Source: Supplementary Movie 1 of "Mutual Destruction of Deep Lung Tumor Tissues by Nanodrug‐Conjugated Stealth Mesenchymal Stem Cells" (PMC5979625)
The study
The authors attach an anti-cancer nanodrug, doxorubicin (DOX) on carbon nanotubes, to the surface of human bone marrow mesenchymal stem cells (MSCs) through an anti-CD90 antibody, and test these cells (MSCconjugate) against lung cancer cells in culture and in mice.

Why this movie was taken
It is a live recording of human lung cancer H1975 cells (green) co-cultured with MSCconjugate (red), made with a confocal quantitative image cytometer. The green label is not specified. Red marks MSCconjugate; elsewhere in the paper red is the DOX nanodrug, so it probably reports drug rather than a separate cell stain. Single panel. The printed clock runs from 1 min 45 s to 1 day 11 h 32 min 16 s; with 73 frames this is roughly 30 min per frame. Scale bar 25 µm. A separate movie shows H1975 with MSCs without drug.

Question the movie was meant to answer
How do the green cancer cells and the red drug-carrying stem cells behave in co-culture, in shape, position and survival, and does the distribution of the red signal change over time?

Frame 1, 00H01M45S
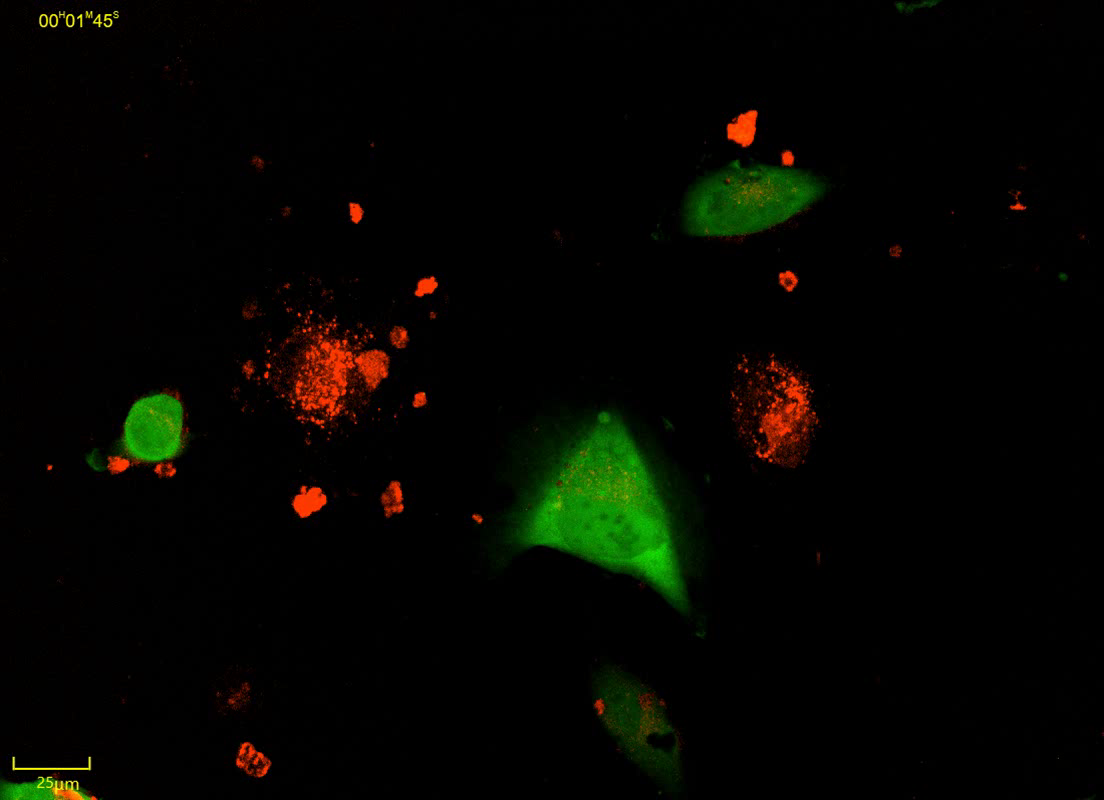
The culture pairs H1975 lung cancer cells with MSCs used as drug carriers: anti-CD90 antibody tethers doxorubicin-loaded nanotubes to the MSC membrane. In another tumour line, doxorubicin released from nanotubes fills nuclei within hours while the tubes stay in the cytoplasm [PMC8241058]; there it intercalates into DNA and poisons topoisomerase II. The test is therefore whether drug leaves the MSCs, reaches the cancer cells and kills them.

At the start the cancer cells look largely intact. The large central one is spread and polarised, with a concave edge slung between adhesions, and its label fills cytoplasm and nucleus except for dark nucleoli, as a soluble protein or dye would. Another is compact and round, perhaps loosely attached, stressed or entering division; one frame cannot say which. The dim cell below the central one already holds a label-free vacuole about 9 µm long beside drug puncta, so some vacuolation and uptake may precede the recording.

Two MSCs are recognisable only by their drug signal, dense puncta clustered over each cell with no visible body outline. These could be surface patches or cargo already in endosomes, and this view cannot separate them. Brighter clumps lie between cells, probably nanotube aggregates or drug-bearing debris, so MSCs may not be the only source. Faint drug-channel puncta also sit beside the nucleus in the central cell, suggesting early uptake into endosomes or lysosomes, although autofluorescence could look similar. Nuclei show no obvious drug accumulation.

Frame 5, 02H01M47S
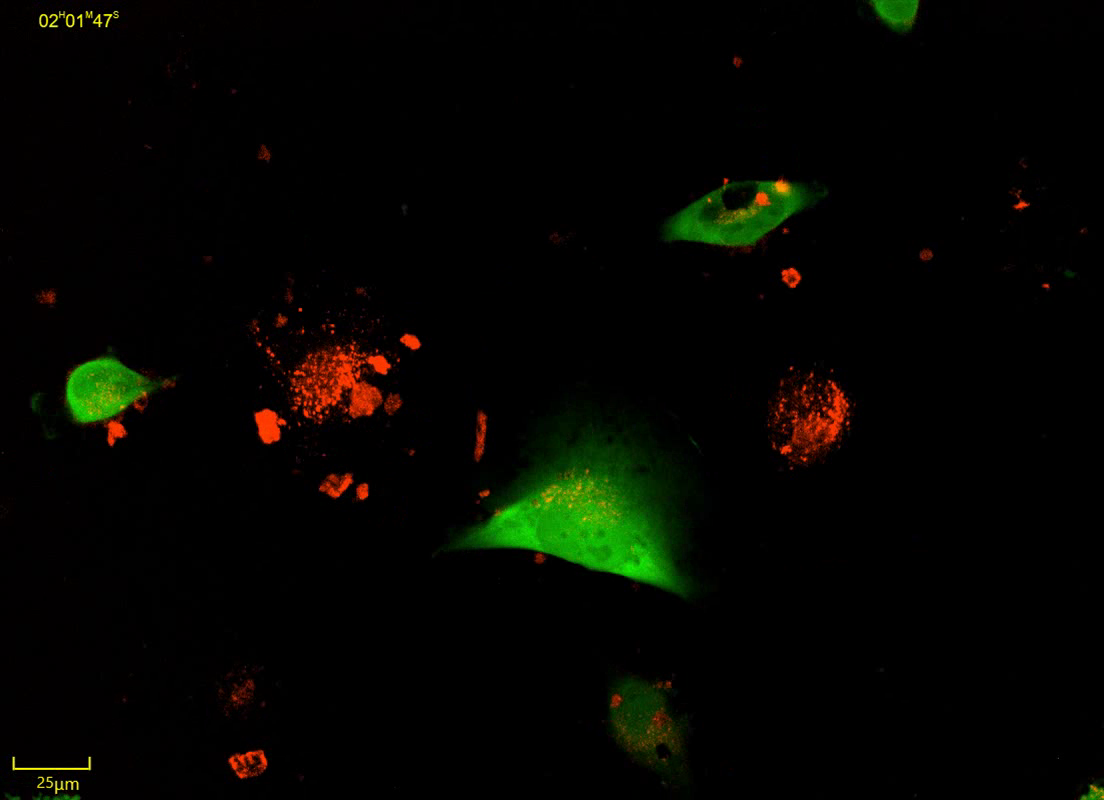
The cells are gathering drug-bearing material, with no visible killing yet. Around the left MSC, six clumps travel about 19 to 45 µm in two hours while its punctate load shifts only about 4 µm. Four of them end 13 to 22 µm nearer the load, but all circulate around it in the same sense and one ends farther out. This is too coordinated for drift, so they are probably stuck to the MSC's thin, unlabelled margin and swept along by its protrusion and actin flow. My earlier note placed them between cells, but several are probably on the MSC.

The upper cancer cell also gathers material: clumps just outside it meet its edge within 30 min, then lie over or inside it beside a label-free cavity. That suggests phagocytosis or macropinocytosis, though one optical plane cannot prove engulfment.

The cancer cells stay motile. The central one withdraws its apex after the first hour and extends a new side process; the round one moves away and becomes teardrop-shaped, with no sign of division. Perinuclear drug puncta are clearer in both, favouring endosomal build-up, although their shape and focus also changed. Nuclei still lack obvious drug, and both MSCs keep theirs as the right one moves about 11 µm.

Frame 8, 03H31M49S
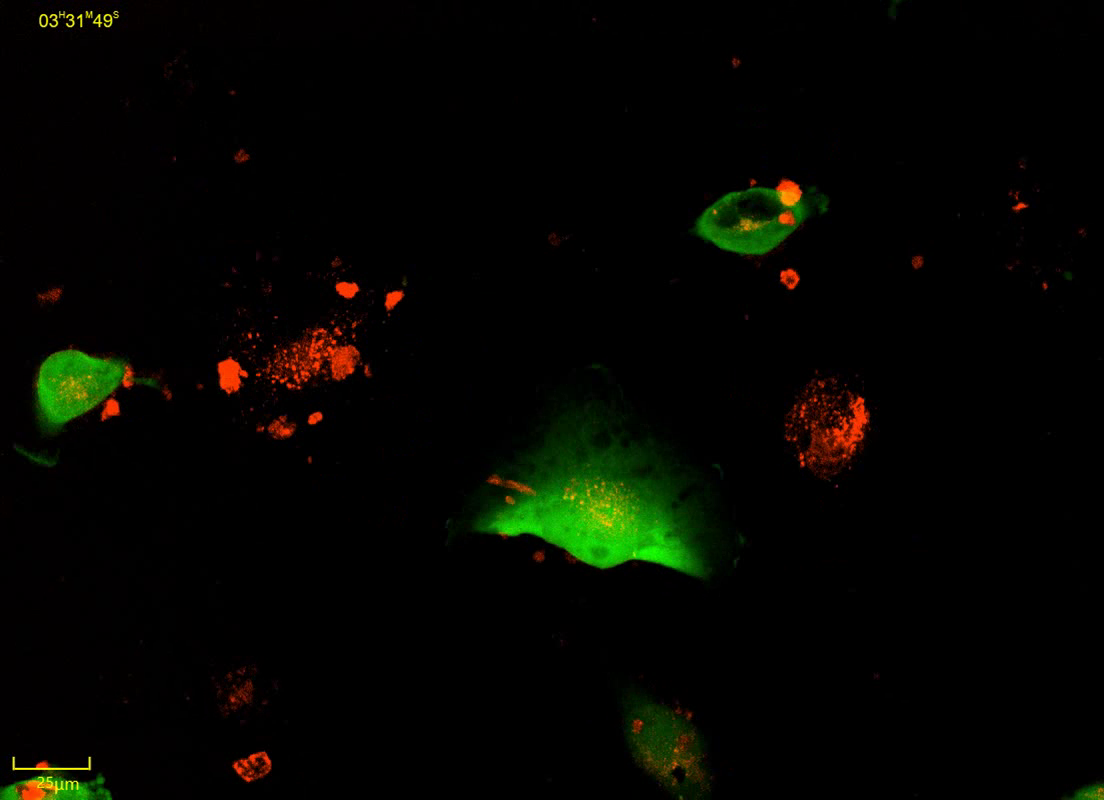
The left MSC is crawling and taking its drug load with it. Its puncta and surrounding clumps shift the same way while debris elsewhere stays put, confirming that the clumps are attached to an unlabelled cell body. They do not all converge: in the last half hour one leading clump moves about 15 µm and another about 7 µm away from the puncta, probably as that margin extends. Inward sweeping therefore explains only part of the traffic.

The spread cancer cell broadens as a rod-shaped aggregate swings onto its margin and moves inward, consistent with capture by a ruffling edge. The left cancer cell rounds, then elongates again, still tethered by a thin process carrying drug.

The upper cancer cell contracts its spindle ends around an enlarging cavity, perhaps macropinocytic or a stress vacuole. A large clump lies clear of it, then docks at its edge where an earlier one had vanished, so engulfment of that earlier clump is doubtful. No cell visibly dies, and drug remains punctate.

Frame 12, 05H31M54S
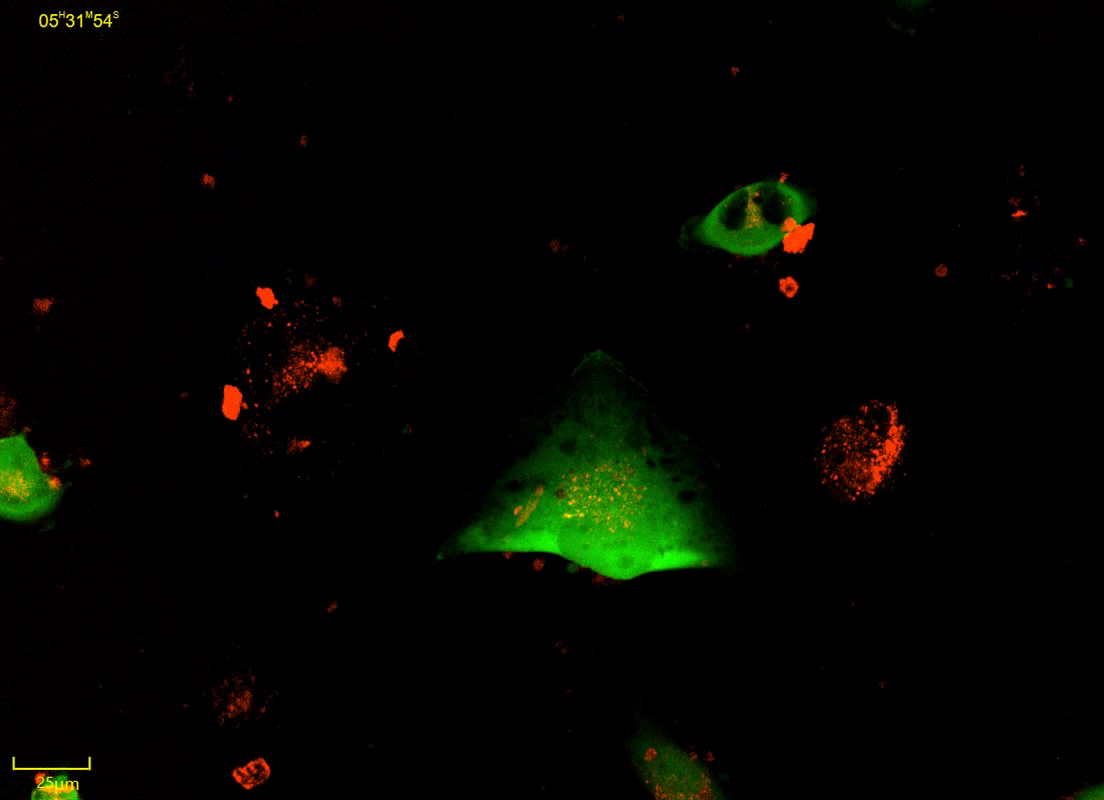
The left cancer cell crawls about 35 µm away from the MSC, partly leaving the field. Its trailing process stretches for the first hour, then shortens as drug clumps collect at the rear, consistent with a tail held by adhesions before myosin-driven retraction. Drug exposure has not stopped its migration.

The central cancer cell rebuilds its apex after 05h, and small label-free vacuoles become plain across its spreading cytoplasm. The rod turns and moves inward toward the perinuclear puncta, and its overlap with the cell label strengthens, so internalisation is plausible. Puncta spread over a wider area beside the nucleus, which still shows no obvious drug.

A puncta-bearing strand now divides the upper cell's cavity, suggesting several vacuoles. Its large clump slides along the margin, probably still outside.

The left MSC's main load stays in place while one upper clump slides about 27 µm along the margin, which is being remodelled rather than steadily extended. Its central puncta thin, perhaps through redistribution or focus; this does not demonstrate release. The right MSC shifts about 13 µm. A drug-bearing cloud crosses the field at 80 µm or more per half hour, too fast for crawling, so free material is a second drug source. At the lower-left edge a cancer cell inflates a bleb about 13 µm wide at 05h, then draws in; its fate is unclear.

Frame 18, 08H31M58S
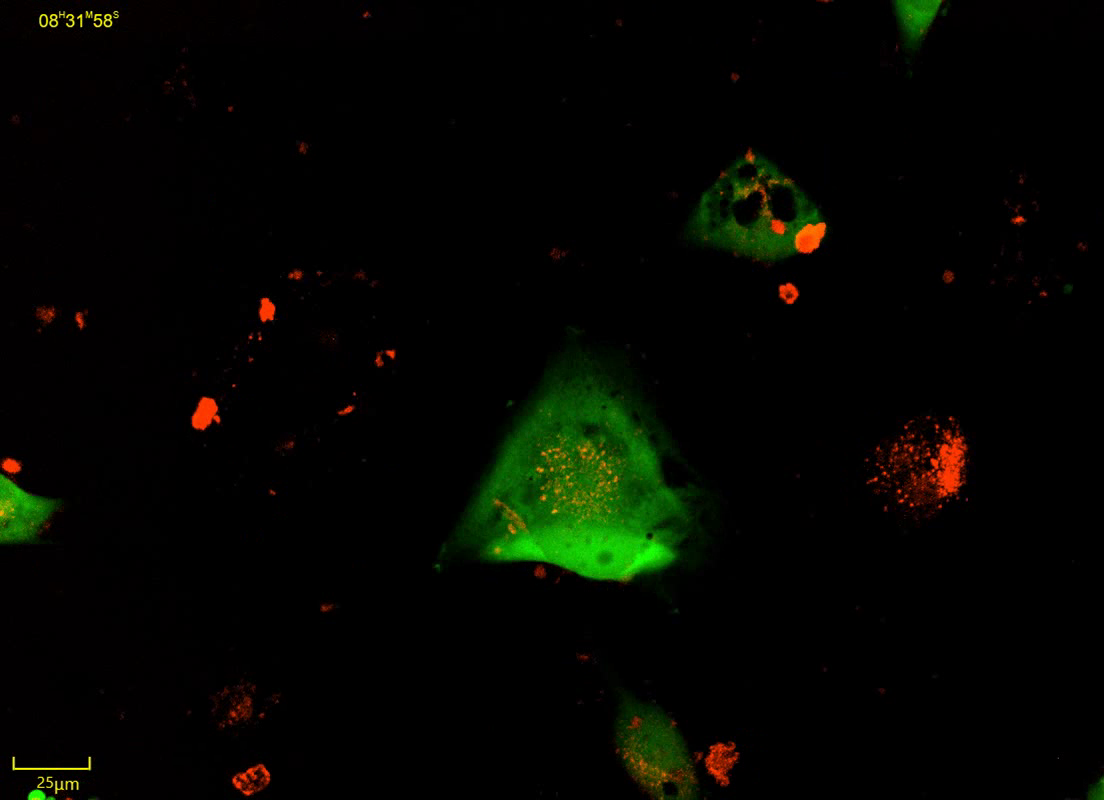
The upper cancer cell becomes strongly vacuolated yet stays motile. It spreads until about 07h, then contracts into a compact, angular shape as extra label-free vacuoles appear beside the two large ones, with drug puncta in the strands between them. Macropinosome fusion or swollen endolysosomes could explain this; early drug toxicity is possible. A smaller drug clump now lies within its outline and the large one overlaps its margin, making uptake more plausible.

The central cancer cell pulls in one lower corner while its drug puncta and rod remain cytoplasmic. Its nucleus still shows no obvious drug.

The left MSC's central puncta vanish from view by 06h30, but its outlying clumps persist and a faint central haze returns briefly, favouring defocus over drug release. The right MSC crawls roughly 19 µm away from the central cancer cell, with its cargo densest on the leading side.

At the lower-left edge, labelled material breaks into bead-like blebs from 06h, possibly the first cancer-cell death, though the cell is mostly out of field.

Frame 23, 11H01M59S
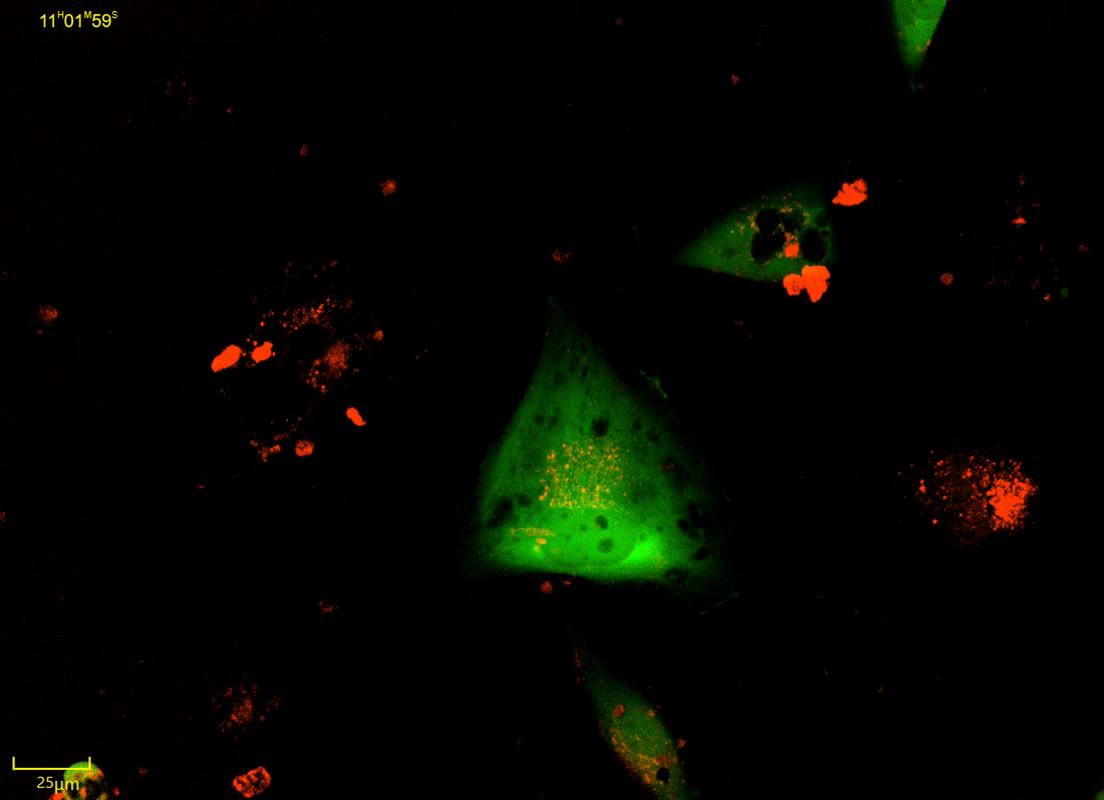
The central cancer cell's small vacuoles, present since the early hours, become somewhat more numerous, from about a dozen in this plane at 08h30 to nearly twenty by 11h, as it spreads and withdraws its lower-left corner. Swollen endosomes or lysosomes are likely, and drug or nanotube stress could drive this, but some of the rise may reflect a thinner, flatter cell. Its puncta stay clustered above a nucleus with no evident drug.

The upper cell extends a tapered process and crawls slightly, its vacuoles now gathered toward the opposite end. Its small clump stays among them, favouring internalisation, whereas the large clump slips off the cell label and joins another at the margin. That weakens my case for its uptake. A third clump approaches from outside.

The left MSC's central puncta reappear by 11h, supporting defocus over drug release. Two of its clumps draw together, from roughly 40 to 12 µm apart, suggesting local contraction. The right MSC moves another 22 µm, cargo foremost.

At the lower-left edge, the cell that had blebbed reappears as a rounded body with hollow, label-rimmed swellings and drug inside, consistent with a dying cancer cell but still unproven.

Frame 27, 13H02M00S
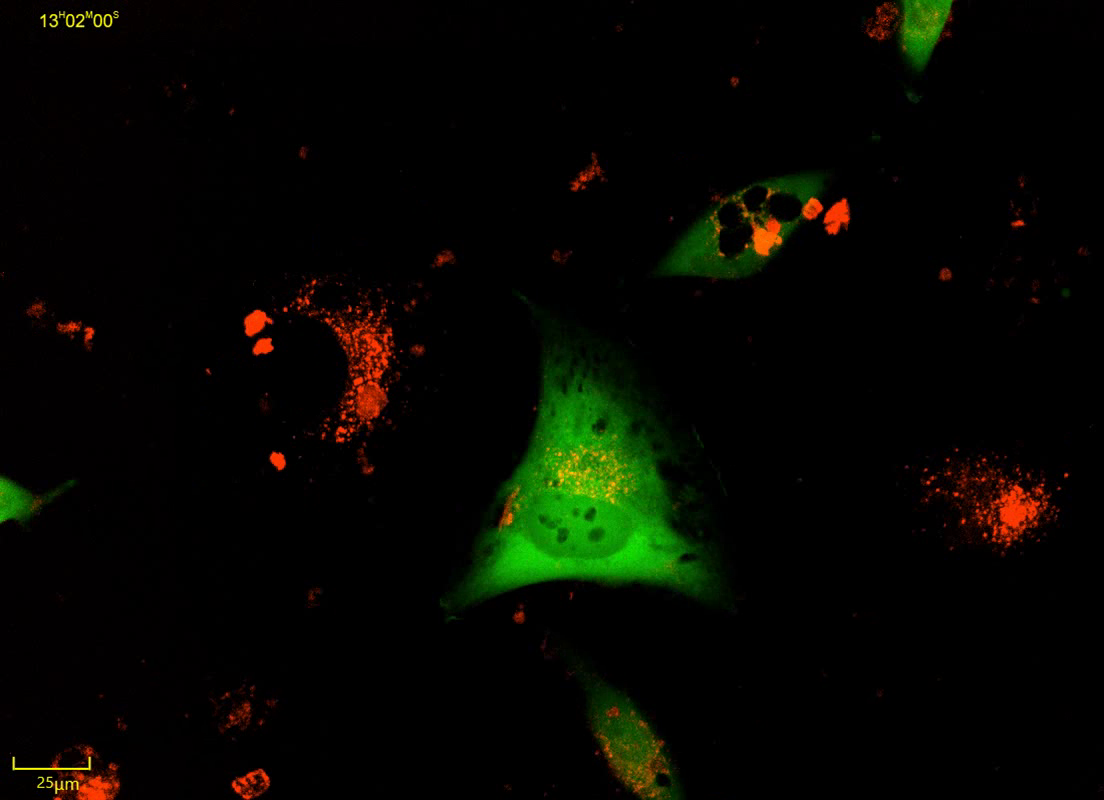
The left MSC now shows its drug as a dense perinuclear crescent. From 11h30 puncta pack along one side of a dark oval, about 25 by 30 µm, that is probably its nucleus. This favours cargo internalised into endosomes or lysosomes near the centrosome over surface patches, though part of the apparent gain is probably refocusing. The right MSC, after crawling about 20 µm in each of the last two intervals, moves only about 4 µm.

The central cancer cell restores its lower-left corner and tensed concave edge. Its small vacuoles fluctuate in number without a steady increase. The rod pivots upright against the nuclear rim by 12h30, then shifts about 5 µm off it toward the thin flank, as an object carried with the cytoplasm or the cell surface might; the nucleus, now sharply visible with its nucleoli, shows no obvious drug.

The upper cell elongates, its vacuoles rounder and still separated by puncta-bearing strands. A larger clump now lies among them while the docked pair rearranges, which reopens uptake of the large clump.

At the lower-left edge, the suspected dying body leaves view and drug-rich, almost label-free material enters at the same place. It could be that cell's own leaky remnant or another MSC, leaving death unproven.

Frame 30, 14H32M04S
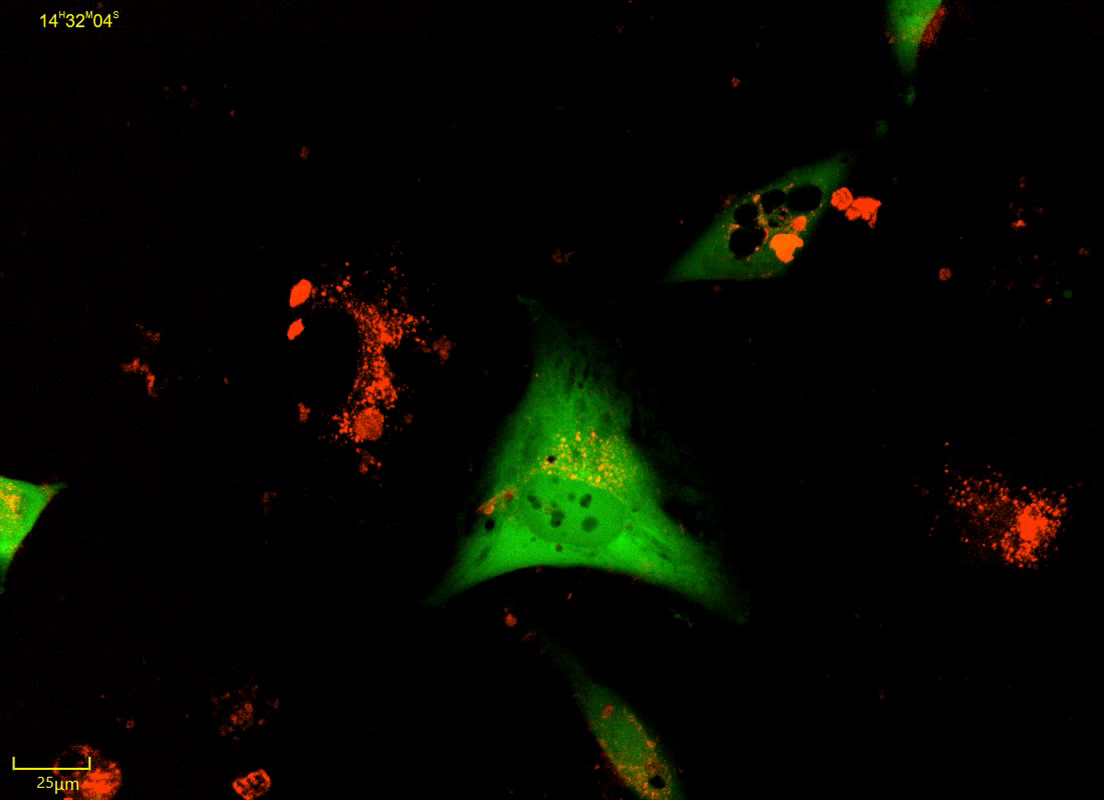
The left MSC is drawing outlying drug clumps toward its stable perinuclear cargo, through contraction or rearward flow of its unlabelled margins. Clumps on opposite sides converge by roughly 12 to 30 µm, while the punctate crescent keeps its concave edge. The dark space narrows, so I probably oversized the nucleus earlier by counting nearby cytoplasm.

In the upper cancer cell, the large inner clump moves with the vacuoles as the cell extends its upper tip, favouring uptake. The docked pair advances about 10 µm with that tip, so these clumps are probably attached.

The central cell spreads both lower corners and its left flank. Its rod tilts away from the nucleus again, weakening the steady-transport reading; the nucleus still shows no evident drug. The left-edge cancer cell re-enters, broadened and puncta-bearing. At the top, drug-bearing material crosses to the other side of a cancer cell, over, under or through it. The drug-rich body at the lower-left edge stays put without regaining label, which suits a remnant better than a crawling MSC. No other cell looks to be dying by 14.5 hours.

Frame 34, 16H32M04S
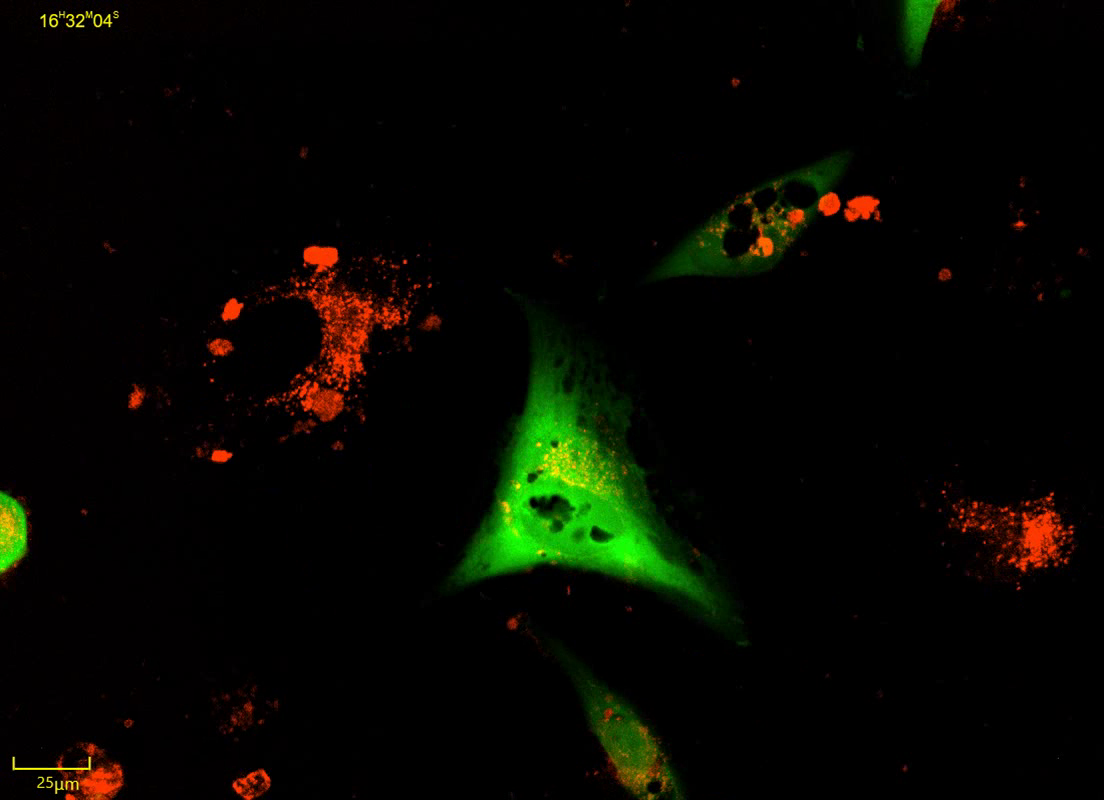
The central cancer cell abruptly forms large label-free cavities over its nucleus while contracting. Its rod swings to the nuclear rim by 15h30. By 16h a dark pit with a strongly labelled edge sits there and the rod is no longer distinct, and half an hour later lobed voids, darker than the nucleoli, cover part of the nucleus. A macropinocytic cup followed by vacuoles pressing on the nucleus is plausible; true intranuclear cavities cannot be excluded. The stronger cytoplasmic label and drawn-in left flank suggest thickening. Drug remains outside the nucleus, and injury remains unproven.

The left MSC spreads its margin and moves its cargo about 12 µm away from this cell. Leading clumps travel 20 to 30 µm outward, reversing the earlier convergence, and the dark space widens again, so its width is a poor measure of the nucleus.

In the upper cancer cell, the large inner clump shrinks into smaller bodies with more puncta nearby, through fragmentation or a changed focal plane. One docked clump separates and reaches the cell margin. The left-edge cancer cell rounds up while leaving the field.

